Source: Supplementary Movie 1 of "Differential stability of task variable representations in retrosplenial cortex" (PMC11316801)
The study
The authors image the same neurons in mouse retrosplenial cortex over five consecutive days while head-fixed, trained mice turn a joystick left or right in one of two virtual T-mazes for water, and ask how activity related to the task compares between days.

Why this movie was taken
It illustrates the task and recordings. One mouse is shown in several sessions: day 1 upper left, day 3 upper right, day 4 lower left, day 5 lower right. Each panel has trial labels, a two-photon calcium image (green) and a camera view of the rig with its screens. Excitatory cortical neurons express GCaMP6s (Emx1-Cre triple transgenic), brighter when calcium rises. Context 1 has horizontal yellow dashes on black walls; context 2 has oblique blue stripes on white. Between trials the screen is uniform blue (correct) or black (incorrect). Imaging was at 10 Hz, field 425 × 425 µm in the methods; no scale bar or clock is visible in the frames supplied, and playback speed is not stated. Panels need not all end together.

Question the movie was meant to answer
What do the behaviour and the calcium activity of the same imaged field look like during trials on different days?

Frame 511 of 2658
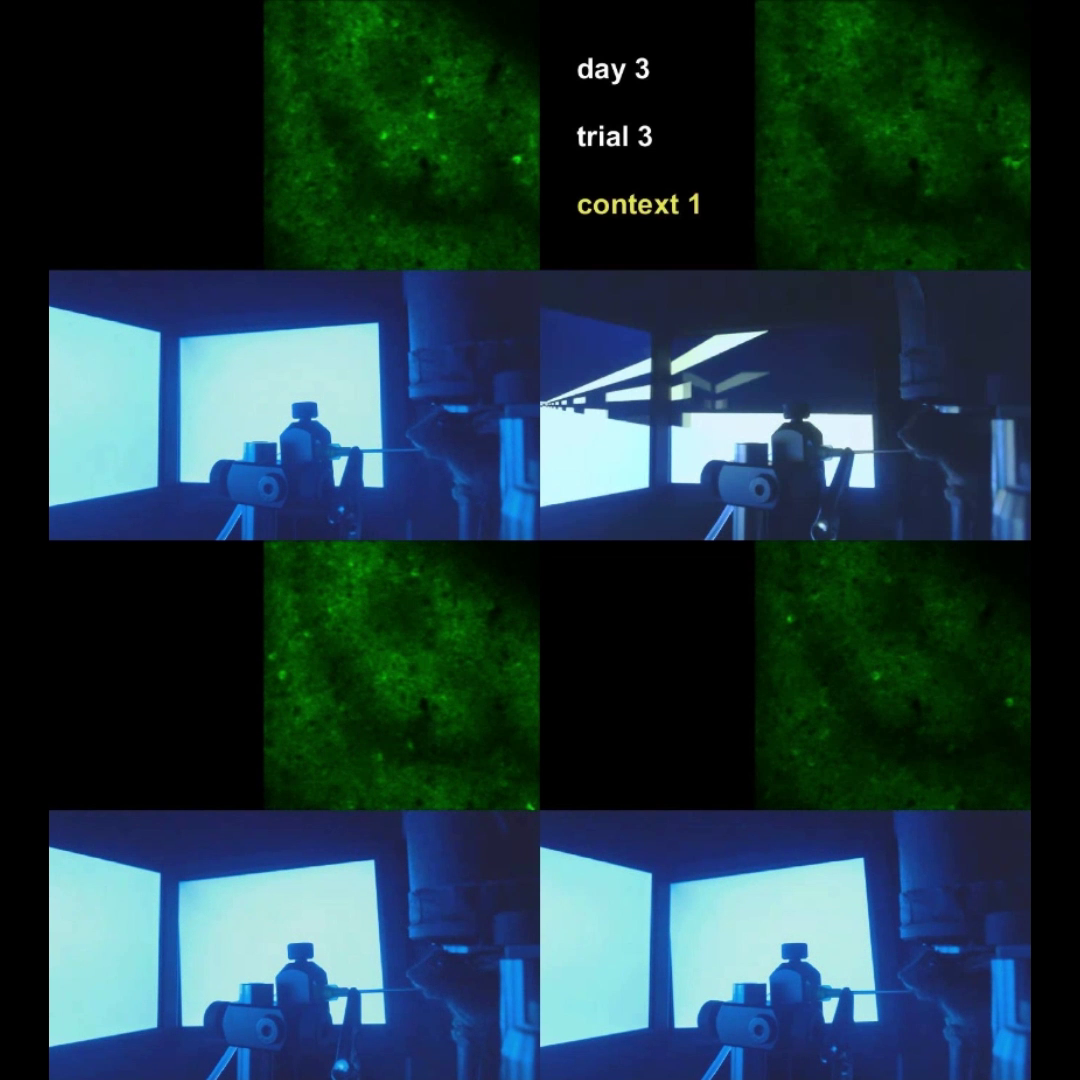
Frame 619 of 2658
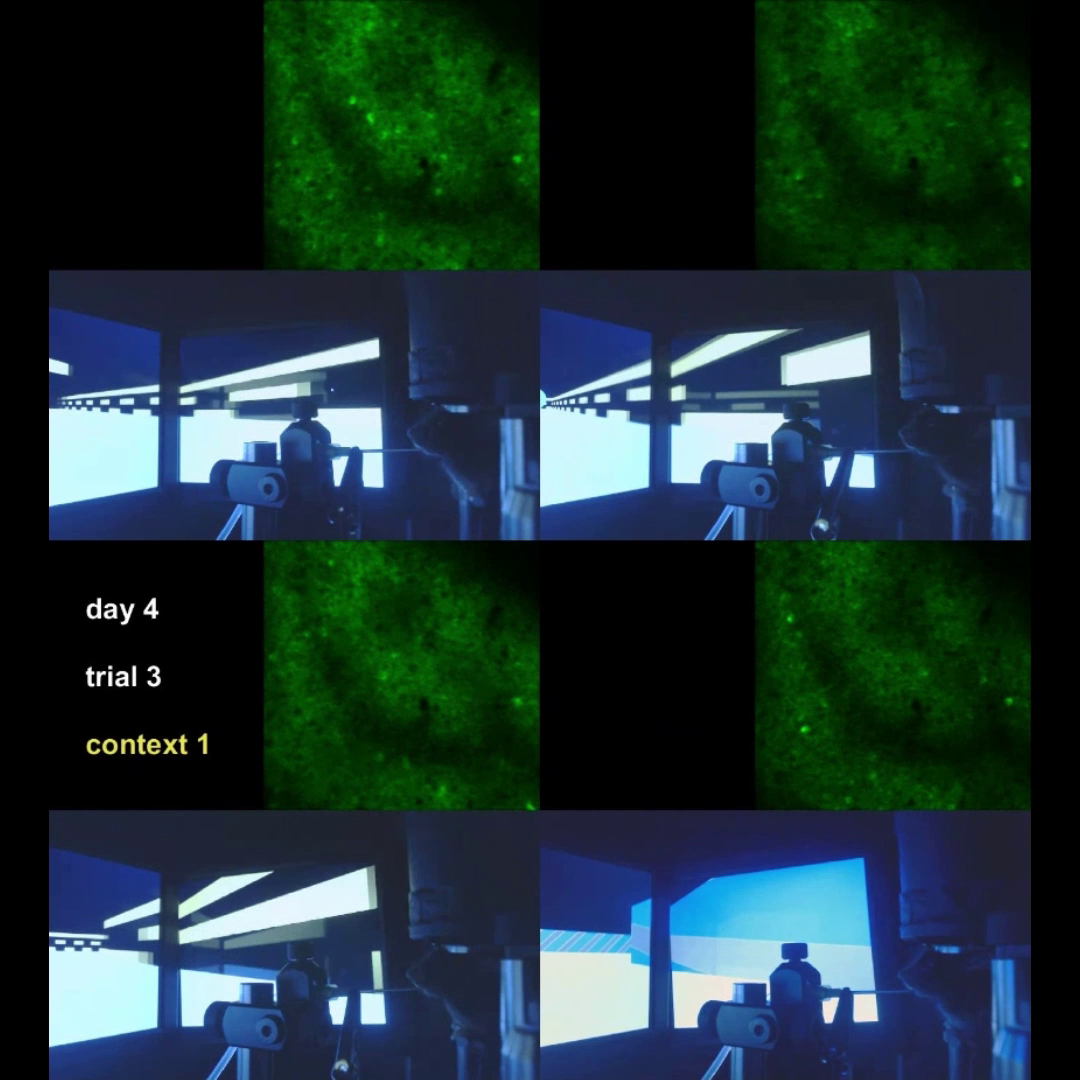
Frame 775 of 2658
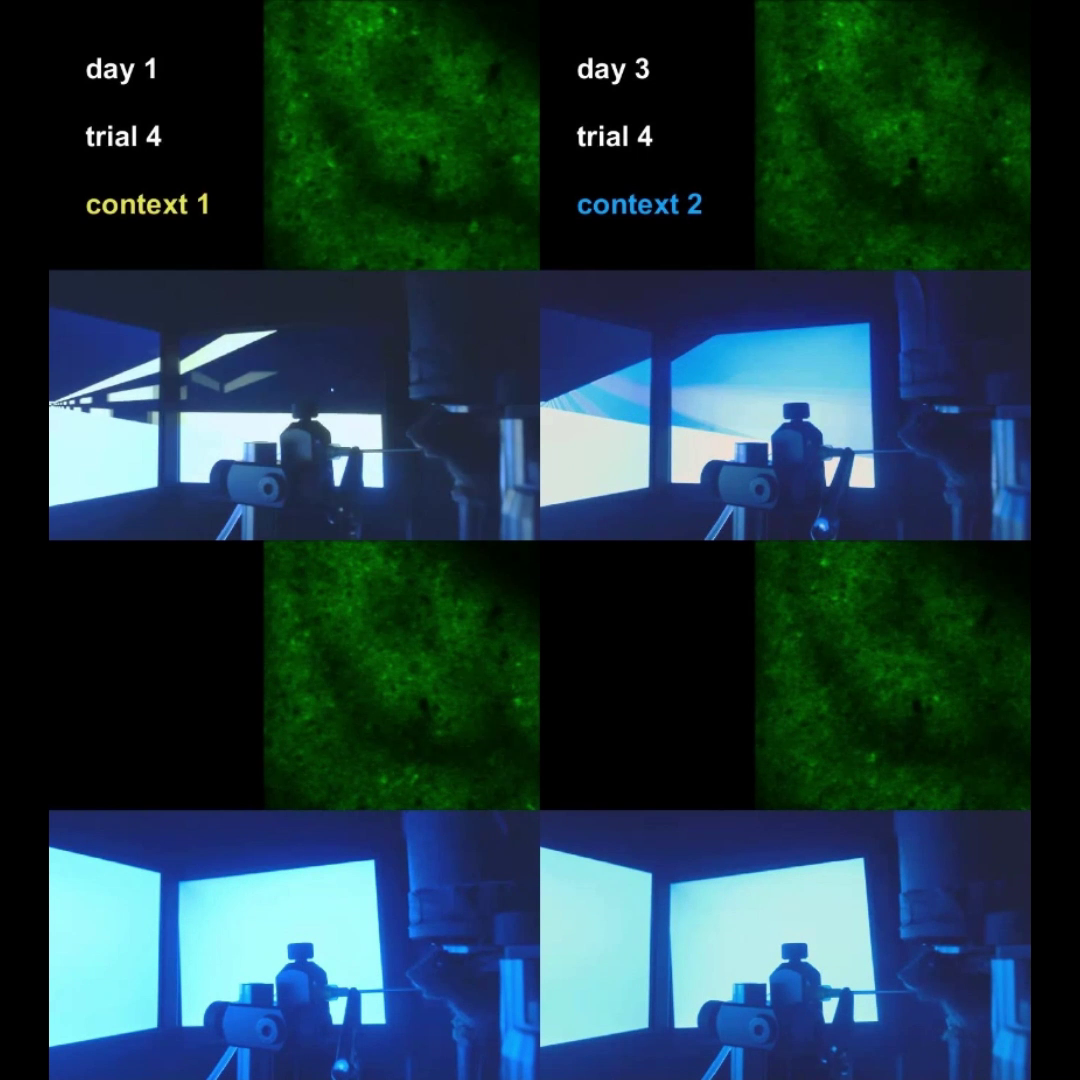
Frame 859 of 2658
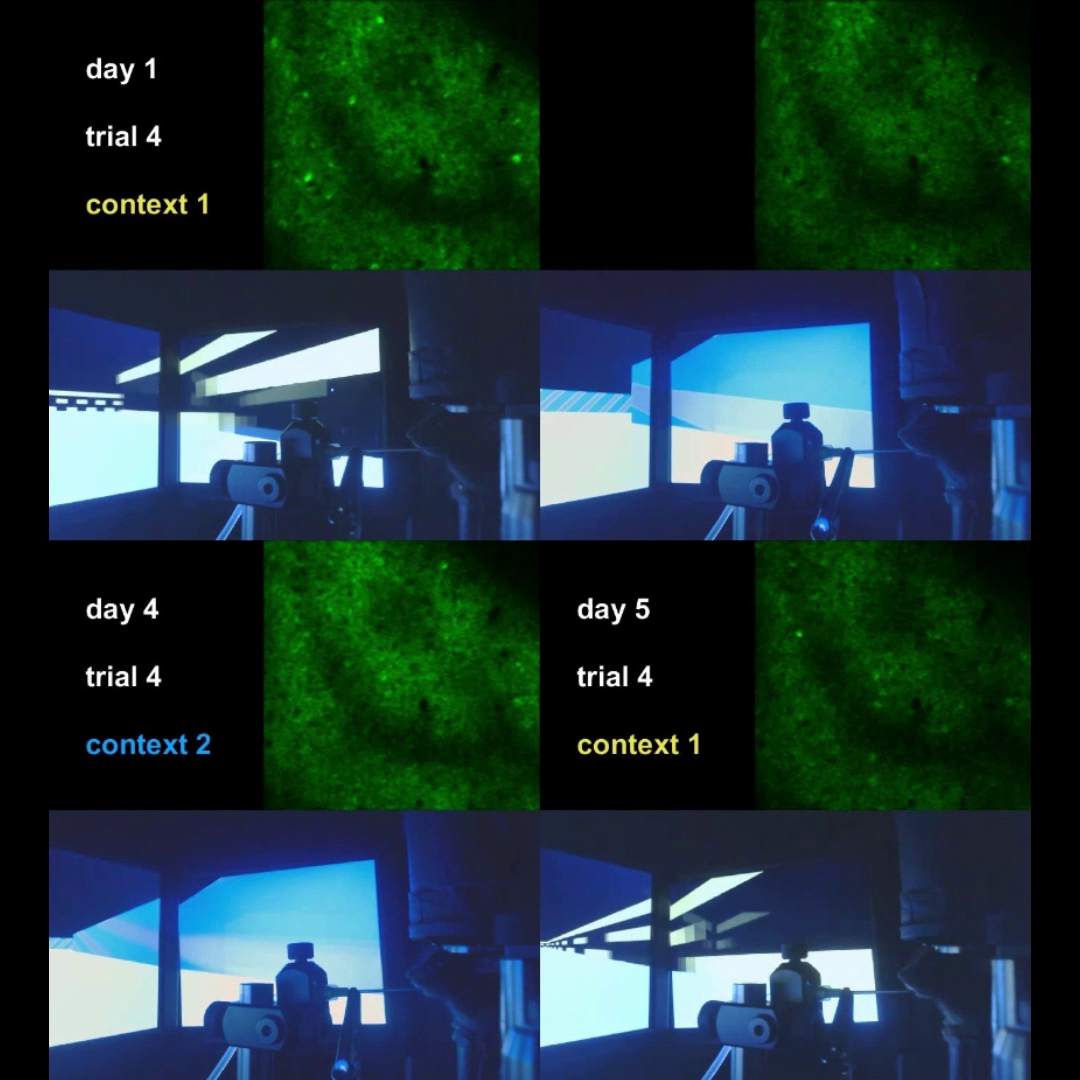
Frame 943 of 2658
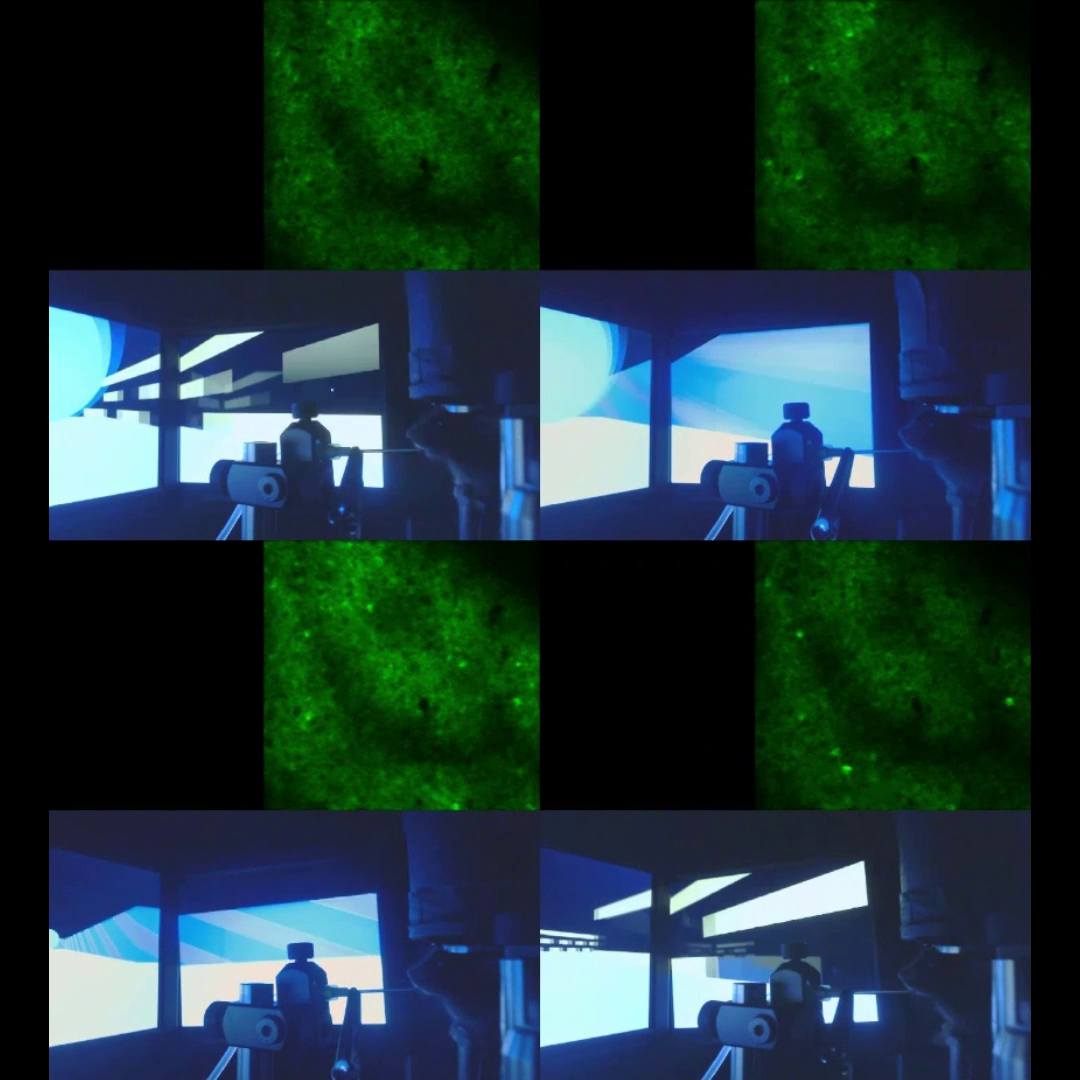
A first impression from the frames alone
While progress through the maze stalls, one neuron holds its activity and others hand over. Seen: the mouse faces a nearly fixed view for about 70 frames with a resting paw. The gap-side neuron stays lit through most of the wait. Over the same interval a far-edge cell that is bright at frame 619 gives way by frame 682 to another cell closer to the far edge and nearer the top. On day 3 trial 6 (around frames 1435-1440) one far-edge cell also fades as another lights during a wait. Inference: some cells may be tied to place or pending choice, so they hold when the scene stops, while others follow elapsed time or a developing decision. Continuous visual flow and visible joystick movement are poor explanations. Gaze, whisking, hidden posture changes and spontaneous firing remain possible.

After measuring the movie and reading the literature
A one-off cell swap during a maze pause
During one unusually long pause at a virtual maze junction some brain cells faded as others lit up, but the scene was still for less than half of the pause, the cell said to hold steady flared at least twice, and the swap did not follow a repeatable rule on the other trials.

The claims needed three pooled tests: does activity stretch with the wait, do the swapping cells keep a fixed phase, and do cells switch on when the scene starts moving? None came out for the proposed account. A fourth, with pupil, face and joystick traces, cannot be run here.

On day 5, trial 3 the mouse reaches the junction and does not commit for about 2.5 s, assuming real-time playback (a 3 s stem lasts about 90 frames). A left-edge cell lights at 611-616 and fades; another lights abruptly at 646. This is real: drift is under 0.4 px and frames do not repeat.

The description is otherwise off. The likely gap-side neuron falls by about half at 631-636 and flares again at 651, although another candidate cell fits "stays lit" better. The scene is fixed only at 616-641; from 646 the wall edge shifts, partly returns, shifts further, then swings the other way. Because the view is coupled to the joystick, the inference is hesitant movement during the "wait". The day 3 wait also has a creeping view and only one detected onset, fewer than expected.

The swap is not a repeatable sequence. The first cell is bright between arrival and trial end in 3 of 40 trials, the second in 17 of 40, at inconsistent latencies. Onsets per second are similar in stem and wait. Eight onsets in this wait against 3.7 expected is a mild, post hoc excess. The coincidence with first movement is suggestive here, but over six trials with a still period there were 7 onsets against 4.9 expected, p=0.22.

Two results speak for the first reader. The gap-side neuron is junction-biased: brighter there than in the intertrial in 40 of 40 trials, and than early stem in 30 of 40. And several cells, including both swapping cells, decay slower (1.5-2.2 s) than the median event (0.83 s), so continued firing is possible. But the neuron's offset does not reliably follow the wait (rho 0.18, p=0.26, n=40), with 76% simulated power for full stretching.

The source already shows cells peaking at different times, including around the decision point, and long response delays. The nearest other paper opened reports RSC sequences through a virtual T-maze. What is new is one anecdote: how cells behave within one long, hesitant wait. Its cause and mechanism are untested, and the claim extends to one mouse and a handful of cells.

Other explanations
1. Start of joystick/view movement triggers the second set (C, E, I, D's second rise). About 10%. For: in this trial they rise at 641-651 and the view first moves at 646. Against: tested over the 6 trials with a still period, 7 onsets in 18 samples around first movement, 4.9 expected, p=0.22, 3 of the 7 from this trial; still periods have a normal rate, 5 in 16 samples. B and G rise while the view is still. Not supported, low power.
2. Place or pending-choice activity stretching with the wait (D). About 8%. For: D is brighter at the junction than in the intertrial in 40 of 40. Against: offset versus dwell rho 0.18, p=0.26, n=40; trough in the wait. Simulated power for full stretching was 76% and only 2 waits are really long, so partial stretching is not excluded.
3. Elapsed-time or developing-decision sequence (B to C). About 4%. For: clear order in 1 trial. Against: inconsistent latencies; B is bright after arrival in only 3 of 40 trials.
4. Eye, face or posture. About 3% as a stand-alone account; untestable here.
5. Drift, splice or repeated frames: under 1%.

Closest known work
Nearest: PMC11316801, the source (opened): same mice and cells, latency-ordered activity through the trial and variable response delay. Left over: activity within a single long wait, not analysed in what I read.
PMC10102117 (opened, passages): RSC neurons transiently active in a sequence spanning a virtual T-maze trial; different task (treadmill), trial-averaged.
PMC6300355 (opened, passages): parietal choice sequences predicted by position and heading; different area.
PMC10412446 (opened, passages): Sst44 inhibitory cells in PPC active at heading corrections, not strongly in RSC; different cell type.
PMC12148932 (search opening only, not opened): RSC holding several hypotheses; a lead only.

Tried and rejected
My own first reading, that the swap was tied to the start of joystick movement, was tested over 6 trials and not supported, so I withdrew it. My first reading that slow indicator decay explains the persistence was narrowed because B, C, G and A decay slower than most events. Phase correlation of the monitor failed because fixed rig edges dominate; a wall-edge profile replaced it but saturates at 17 px. Exponential fits (0.8-3.5 s) were contaminated by re-firing. In a check the peak nearest E was 6 px off, so those E onsets are not used. The strict detector misses gradual or repeated rises such as D's and E's. Paw movement was not measured. A check ran out of memory.

